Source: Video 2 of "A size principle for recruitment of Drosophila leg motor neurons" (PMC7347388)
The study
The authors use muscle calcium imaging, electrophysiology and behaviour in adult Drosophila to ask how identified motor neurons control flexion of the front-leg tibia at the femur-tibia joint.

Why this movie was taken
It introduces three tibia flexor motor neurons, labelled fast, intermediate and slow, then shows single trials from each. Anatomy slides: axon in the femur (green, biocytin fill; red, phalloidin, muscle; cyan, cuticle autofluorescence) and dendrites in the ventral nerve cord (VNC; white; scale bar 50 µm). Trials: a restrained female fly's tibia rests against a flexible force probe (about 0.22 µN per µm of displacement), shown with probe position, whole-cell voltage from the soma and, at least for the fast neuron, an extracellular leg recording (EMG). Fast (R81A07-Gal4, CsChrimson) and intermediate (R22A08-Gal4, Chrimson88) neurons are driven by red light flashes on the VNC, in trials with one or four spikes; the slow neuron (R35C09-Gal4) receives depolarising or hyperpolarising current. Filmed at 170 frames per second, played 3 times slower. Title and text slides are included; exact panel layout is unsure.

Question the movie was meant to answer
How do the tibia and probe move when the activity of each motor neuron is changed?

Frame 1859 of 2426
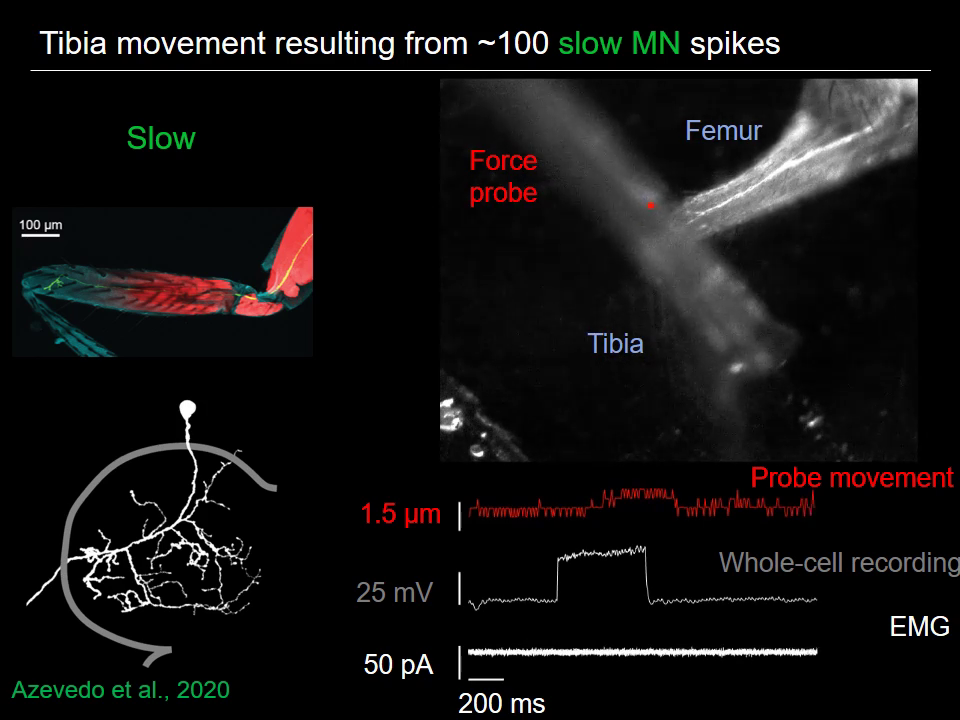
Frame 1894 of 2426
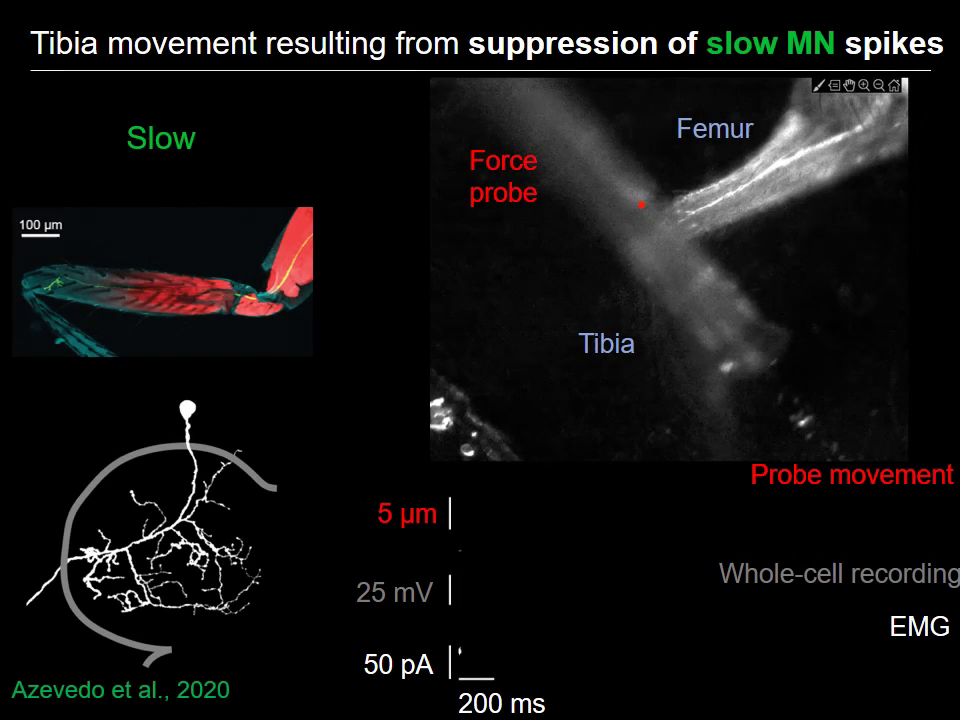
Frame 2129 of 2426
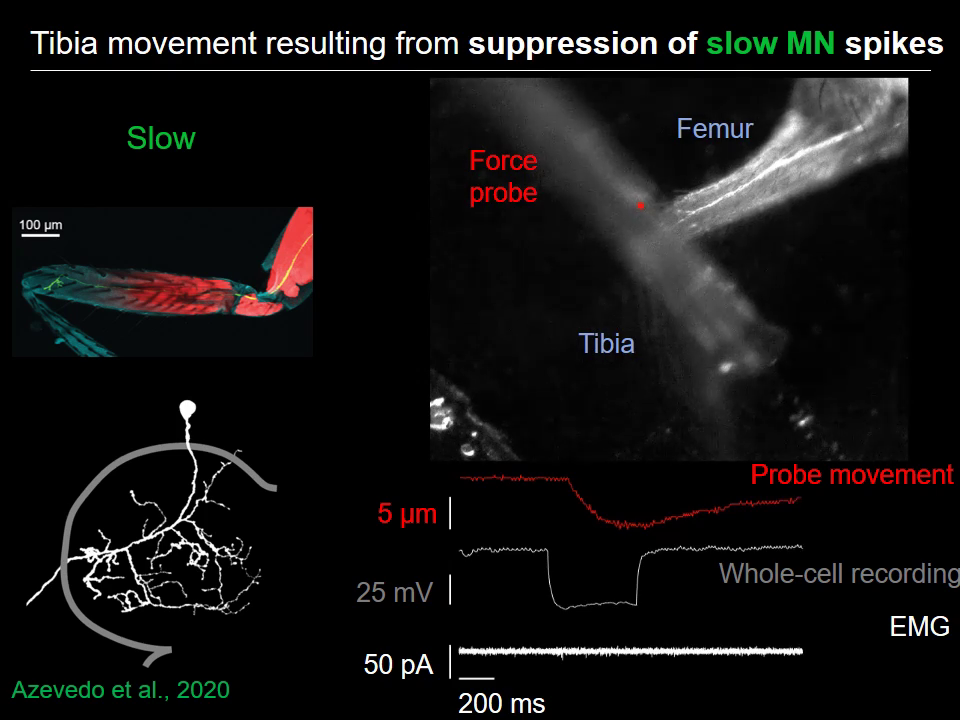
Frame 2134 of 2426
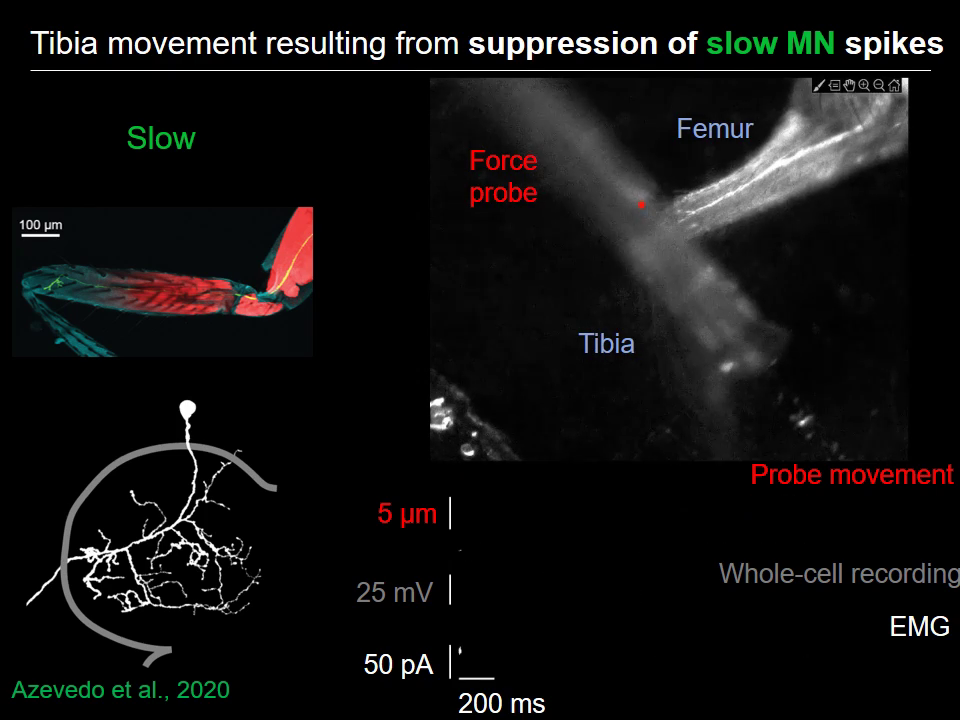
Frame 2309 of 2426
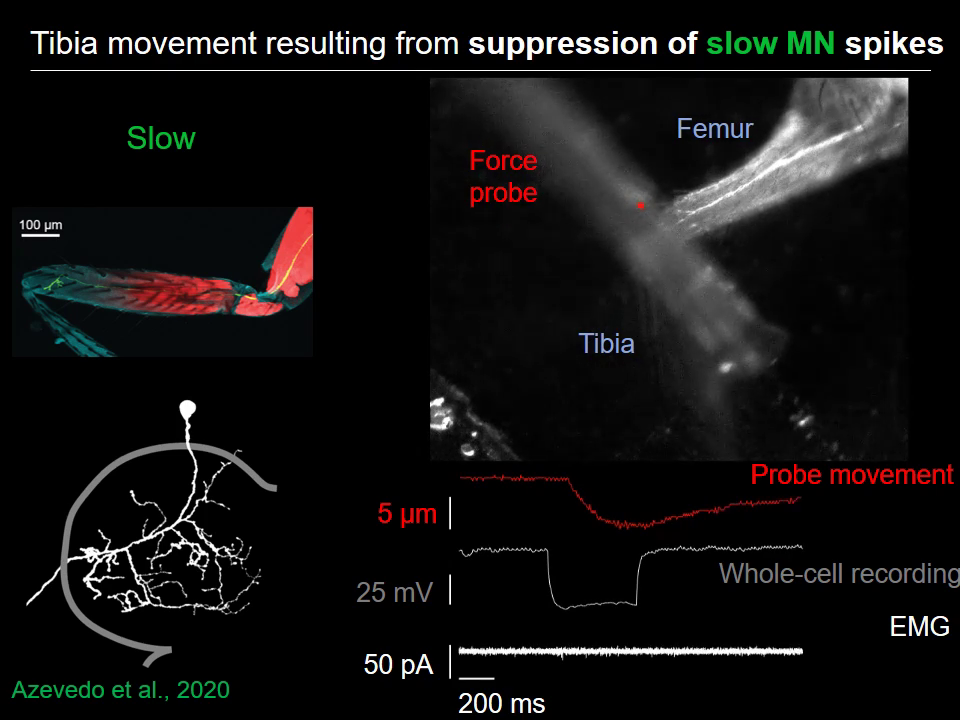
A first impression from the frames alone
Silencing the slow neuron changes force about sevenfold more than adding ~100 spikes. Seen: suppression moves the probe about 7 µm (1.6 µN) in the extension direction, while ~100 spikes during a similar 500 ms step move it only about 1 µm (0.2 µN) in flexion. The leg appears to be in the same posture in both trials. Inference: the slow unit's fibres may rest near the top of a saturating rate-force curve, so the neuron would control force mainly by pausing. Alternatives are that extra spikes fail at the terminal, that the two trials began from different resting rates, or that an opposing muscle limits flexion. The background describes both manipulations but does not explain the asymmetry.

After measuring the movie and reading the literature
Slow leg neuron: silencing outweighs extra firing
In one fly, silencing a slow leg motor neuron cut the leg's pull about eight times more than extra firing raised it, but the source paper already plots this, and its figure shows the change is about equal both ways for small shifts in firing and much weaker across flies.

What could not be tested comes first: the movie holds one trial in each direction, its spikes cannot be counted, and no other movie opened carries force or voltage (0 of 2). Cause is therefore inferred from the source paper's figures.

The slow flexor motor neuron of the fly's front leg fires at rest and holds a small, steady pull on the force probe. Silencing it changes that pull far more than driving it. This is seen. Against each slide's own scale bar, depolarisation raises the probe 0.96 µm (0.21 µN) and hyperpolarisation lowers it 7.3 µm (1.63 µN), a 7.6-fold difference. The tibia image agrees: about 1.9 pixels against at most 0.12 the other way, from the same posture, with debris and femur still.

The '100 spikes' needs care. If the cell is that of Figure 4C, which the traces suggest, the largest step holds about 59 spikes, about 35 above rest, and silencing removes about 23; counts at high current are uncertain.

Figure 4C already plots five current levels in one cell. From 48 Hz, three positive currents (79 to 118 Hz) all stop at +0.9 µm. Slowing to 22 Hz costs 1.1 µm; falling to 3 Hz costs 7.6 µm. With excitatory input blocked by MLA the neuron rests near 10 Hz, resting force drops about 1.5 µN, silencing does nothing, and the same currents raise the probe 3.3 to 8.6 µm. A steep low-rate fall with little headroom above rest, on slow and history-dependent muscle, fits best, at about 50%.

Several measurements go against it. In MLA, force is graded between 44 and 73 Hz, and 44 and 51 Hz give different forces, so no single static curve suffices. All but one of about nine slow-cell curves in Figure 4D still rise with added spikes. The text says force had not peaked by 500 ms. Other motor neurons may contribute.

Control mainly by pausing is not supported. Near rest, 15 spikes added or 13 removed move the probe about 1 µm either way. Another slow neuron, resting at 28 Hz, adds roughly 6 µm. Eye-read medians across cells suggest about 2.4-fold, in unmatched groups.

The paper plots all of this (Figure 4C, D, F) and says resting firing maintains force. In the passages read it does not state the ratio. Saturating, nonlinear slow-motor-neuron force is documented in the locust (PMC6812852). The finding is real, already in the source paper, and ordinary for insect tonic muscle.

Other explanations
1. Network contribution: silencing also changes other flexor or extensor neurons. About 25%. For: the paper raises other motor neurons as a possible reason for the slow release; the sharp -25 to -50 pA jump could be passed to partner cells; MLA lowers their drive too, so the MLA gain is not proof of a single-unit curve. Against: silencing in MLA has no effect; the EMG shows at most one small deflection in the step, but slow units are invisible in EMG. Not excluded, untested.

2. Kinetic hysteresis or catch-like tension: -25 pA looks harmless only because 500 ms is too short. About 15% alone, and likely a contributor. For: slow, incomplete recovery; unequal MLA forces at similar rates. Against: positive steps all end at the same height despite 79-118 Hz.

3. Extra spikes failing at the terminal, or miscounted: about 5%. The slow axon's spikes cannot be seen in EMG and counts at high current were hand-tuned. Against: the same currents give graded force in MLA.

4. Different resting rate between trials: under 5%. Figure 4C baselines overlap and posture matches.

5. Joint end-stop, probe contact or opposing muscle limiting flexion: under 5%. The fly pulls this probe up to 400 µm. Complete release would set a floor on extension and hide part of the asymmetry. Opposing muscle was not recorded.

6. Display scaling or drift: rejected (1.5 vs 5 µm bars accounted for).

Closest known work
PMC7347388 (source, opened) is nearest: same neuron type, both manipulations plotted. What is left: the ratio and the low-rate cliff in one cell are not spelled out in the passages read.

PMC6812852 (opened passages) is the nearest other paper: locust slow extensor tibiae (SETi) motor neuron. Same: force depends nonlinearly on spike rate, with saturating force potentiation, strongest model differences near 20 Hz, frequency-dependent decay; catch-like effects discussed. Differs: locust hind leg extensor, isometric stimulation, no silencing from a resting discharge.

PMC3823925 (opened passages): stick insect joint model in which slow fibres hold posture. Differs: a model; in the passages read, firing-rate saturation is not tested.

PMC7752136, PMC8665017, PMC12844901 (not opened): abstracts concern fly leg proprioception or inhibitory circuits.

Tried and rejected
Drift or display scaling (rejected). Different posture between trials (rejected). Repeats as independent trials (replays). EMG recruitment of a large unit as cause (one small deflection only; slow units not visible). Linear rate-force relation in this cell: scaling from the -50 pA slope predicts +11.5 µm at +100 pA and -4.5 µm at -25 pA, against +0.9 and -1.1 (assumes near steady state, which the text questions). A single static saturating curve: not sufficient, since MLA forces at 44 and 51 Hz differ. Replication in Videos 3 and 7 (no force or voltage). Eight literature searches found nothing closer in the fly.

